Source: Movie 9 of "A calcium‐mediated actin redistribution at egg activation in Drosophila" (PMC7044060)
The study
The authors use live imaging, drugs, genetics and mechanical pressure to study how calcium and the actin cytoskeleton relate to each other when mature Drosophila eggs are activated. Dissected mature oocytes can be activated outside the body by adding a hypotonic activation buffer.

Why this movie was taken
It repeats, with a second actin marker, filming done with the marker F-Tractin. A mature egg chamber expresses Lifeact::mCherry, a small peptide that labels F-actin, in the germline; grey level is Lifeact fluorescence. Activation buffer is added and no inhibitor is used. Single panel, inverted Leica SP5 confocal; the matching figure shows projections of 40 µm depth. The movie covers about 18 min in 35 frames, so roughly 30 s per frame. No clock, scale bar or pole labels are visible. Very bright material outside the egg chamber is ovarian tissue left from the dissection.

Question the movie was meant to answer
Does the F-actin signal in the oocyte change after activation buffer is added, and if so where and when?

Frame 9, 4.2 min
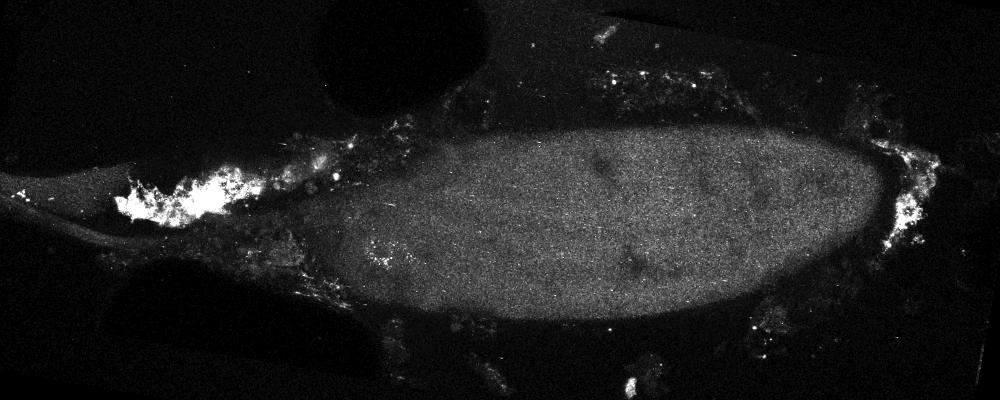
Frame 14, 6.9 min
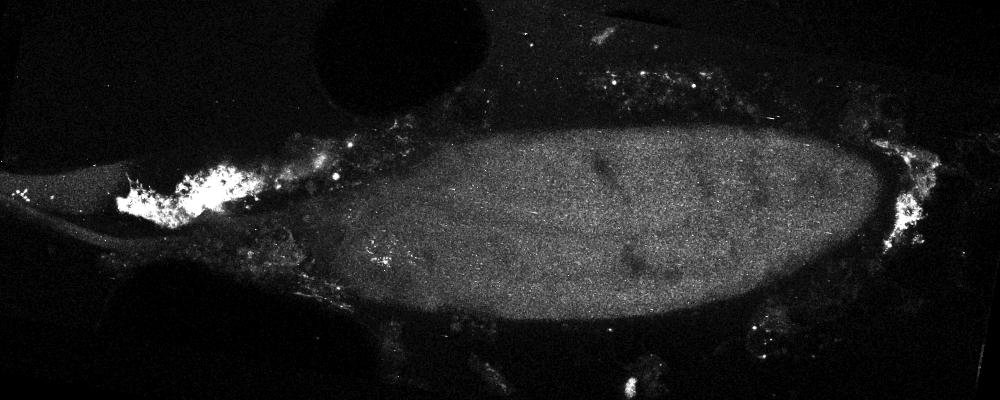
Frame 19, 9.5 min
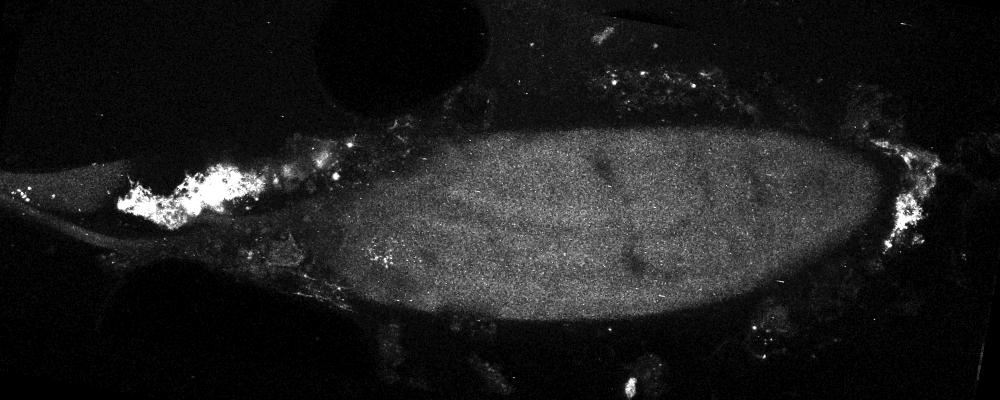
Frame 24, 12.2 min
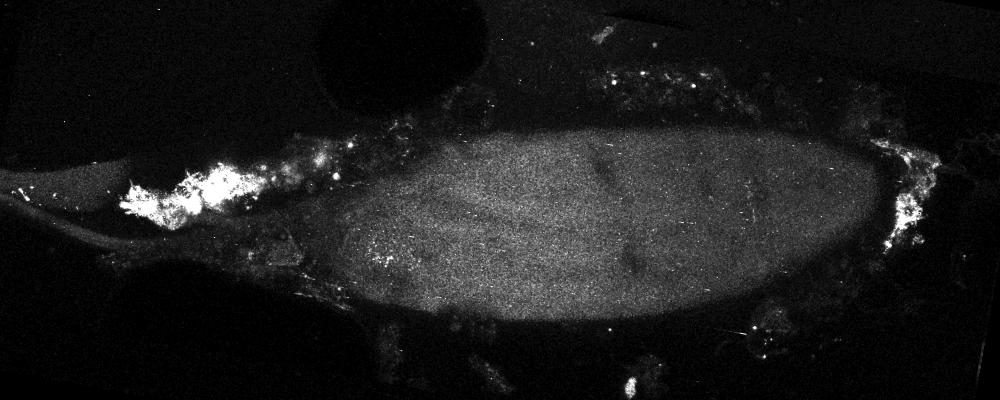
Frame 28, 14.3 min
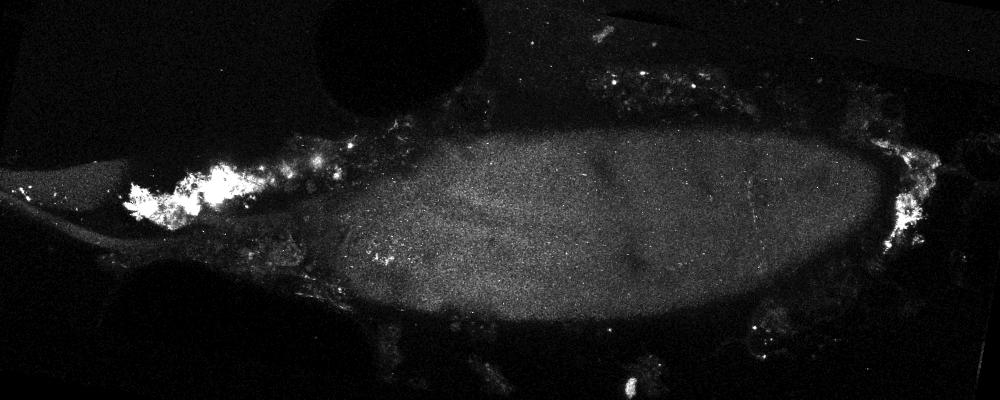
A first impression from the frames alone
The oocyte's F-actin signal passes as a two-phase wave: a modest rise, then a larger loss that ends below the starting level. Seen: Lifeact rises first in the posterior and middle from about 3 min, crests near 5 min (posterior), 8 min (middle) and 11 min (anterior), then falls in the same order. Around 9.5 to 12.2 min one half gains while the other loses, with outline and neighbouring tissue steady, so uniform bleaching cannot explain it. Known: in other work a calcium wave usually starts at the posterior on activation. Inference: a travelling signal first promotes F-actin assembly or cortical gathering, then disassembly or dispersal. The undershoot is the less expected part, because a simple passing pulse would return to baseline.

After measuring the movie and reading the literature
Actin wave in fly egg leaves dimmer wake
When a fly egg is activated, an actin label brightens and then fades in order from back to front, as the paper already reports; in this one egg the back and middle end up dimmer than just before the wave, but no other movie shows that convincingly.

A mature fly egg placed in activation buffer swells, loses the actin pattern of its folded cortex, and is crossed by a calcium wave. The question is what the actin label does next, and where it ends.

Four controls are missing: free mCherry, an unactivated egg, a z-stack, and calcium in this same egg. So the cause of what follows is untested.

What is seen is clear. In Movie 9 Lifeact rises and then falls in 12 of 12 bins, from posterior to anterior. Between frames 18 and 24 the anterior end holds or gains up to 9% while the posterior half loses 20-30%. Bleaching cannot do that, and the tip, most edges and the dark landmarks stay still. Two of the four other movies opened, both F-Tractin in activation buffer, show the same order. In the one with calcium co-imaged, actin trails calcium in 8 of 8 bins.

The undershoot needs narrowing. Raw, 12 of 12 bins end below their pre-wave level. Tissue outside the egg loses 12-26%, depending on which piece is used. Under each of the three references the posterior two-thirds, 8 of 12 bins, still dip by 8-31%; the anterior third is back to within 7% of its earlier level or above it, apart from bin 4 (0.87) with the weakest correction. The posterior tip then climbs back in the last frames. The baseline itself is unsure, because the buffer jump fills frames 1-3 and the posterior wave starts before dispersal has clearly settled.

Other movies do not back the undershoot. Raw, 6 of 8 bins in Movie 6 and 5 of 8 in Movie 7 end low, but only 2 and 0 remain if they bleached as this movie did. Movie 8 is confounded by bleaching. In distilled water 8 of 8 bins end above their earlier level.

The source paper reports this wave from this experiment in Figure 3c, and its loss in sarah mutants and with 2-APB. It describes F-Tractin recovery 'to its initial state', yet its 15 min Lifeact panel looks dimmer than 0 min, and Figure 1's legend says actin is less enriched at the cortex after activation. A lower end state is therefore half-reported already.

'Assembly, then disassembly' remains an inference: a maximum projection cannot separate lost filaments from filaments moved or gathered, and puncta counts did not show clear gathering. My verdict: a real and published wave; a probable regional dip in one egg, not established as general. Bleach-corrected traces of the ten Lifeact eggs, with free mCherry and a later end point, would settle it.

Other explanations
1. Bleaching. For: outside tissue loses 12-26%, enough to explain all or nearly all of the anterior dip and, at the main-movie rate, all of Movie 7's and most of Movie 6's. Against: it cannot raise one half while the other falls, and 8 of 12 bins stay below 0.95 under all three references. Whole cause of the wave under 5%; whole cause of the posterior dip in this egg about 15%.
2. Dispersal not finished before the wave. For: bin 3 falls from 80 to 70 between frames 4 and 12 before it rises, and the posterior wave starts so early that its baseline may lie on that slope. Against: the fall has an ordered, sharp front. About 40% as the main cause of the dip.
3. Focus, tilt or movement. Against: tip, most edges and landmarks steady. For: shape jump in frames 1-3, early swelling, landmarks shallower late. About 5% for the wave, 10% for the dip.
4. Swelling dilution. For: real swelling. Against: gives no ordered front; sarah and 2-APB eggs swell without a wave (paper). May add a few percent.
5. Calcium or pH effect on probe or optics. Against: two probes with different fluorophores; local pressure-induced calcium gave no actin change (paper). For: no free-fluorophore control. About 7%.

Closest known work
PMC7044060 (source, opened) is the nearest. Same: wave, order, fall, calcium dependence, lower cortical enrichment after activation. Differs: calls the end of the wave recovery to the initial state. Left as new: only the regional size of the dip relative to the pre-wave level, in one egg.
PMC8331238 (opened at actin passages): cortical actin dispersion, calcium wave, then F-actin wavefront; no end level below pre-wave in those passages.
PMC5140269 (calcium-mediated actin reset, opened at passages): calcium causes opposite ER and cortical actin changes, reversed within minutes; cortex falls first, and no lasting undershoot in those passages.
PMC2990714 (starfish, opened at passages): biphasic rise of membrane PIP2 after the calcium wave; different molecule and animal.
PMC4400597 (opening of abstract only): the calcium wave, not actin.

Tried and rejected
- Bleaching, drift and outline change as the cause of the wave: rejected.
- Undershoot over the whole oocyte: not supported. Bins 1-3 are at 1.02 or more with two of three references, 0.93-0.97 with the third.
- Undershoot as a repeat in Movies 6 and 7: not shown; 2 of 8 and 0 of 8 bins survive an assumed main-movie bleach.
- Movie 8 as a strong repeat: rejected. Actin steps to 0.87 across frames 23-25, an approximate dorsal-appendage region steps to 0.81 and falls to 0.47 overall. Its actin also falls while calcium still rises, against a simple 'actin falls when calcium falls' rule.
- Formation of puncta as direct evidence of redistribution: not shown. Fixed-threshold counts fall; peaks above five noise units rise only from 2-4 to 12-17 posteriorly, and stay at 0-1 anteriorly.
- Late posterior brightening as a second wave: last 3-4 frames of one movie only; too short to call.
- Background choice: without subtraction bins 5-12 are still 0.66-0.74.

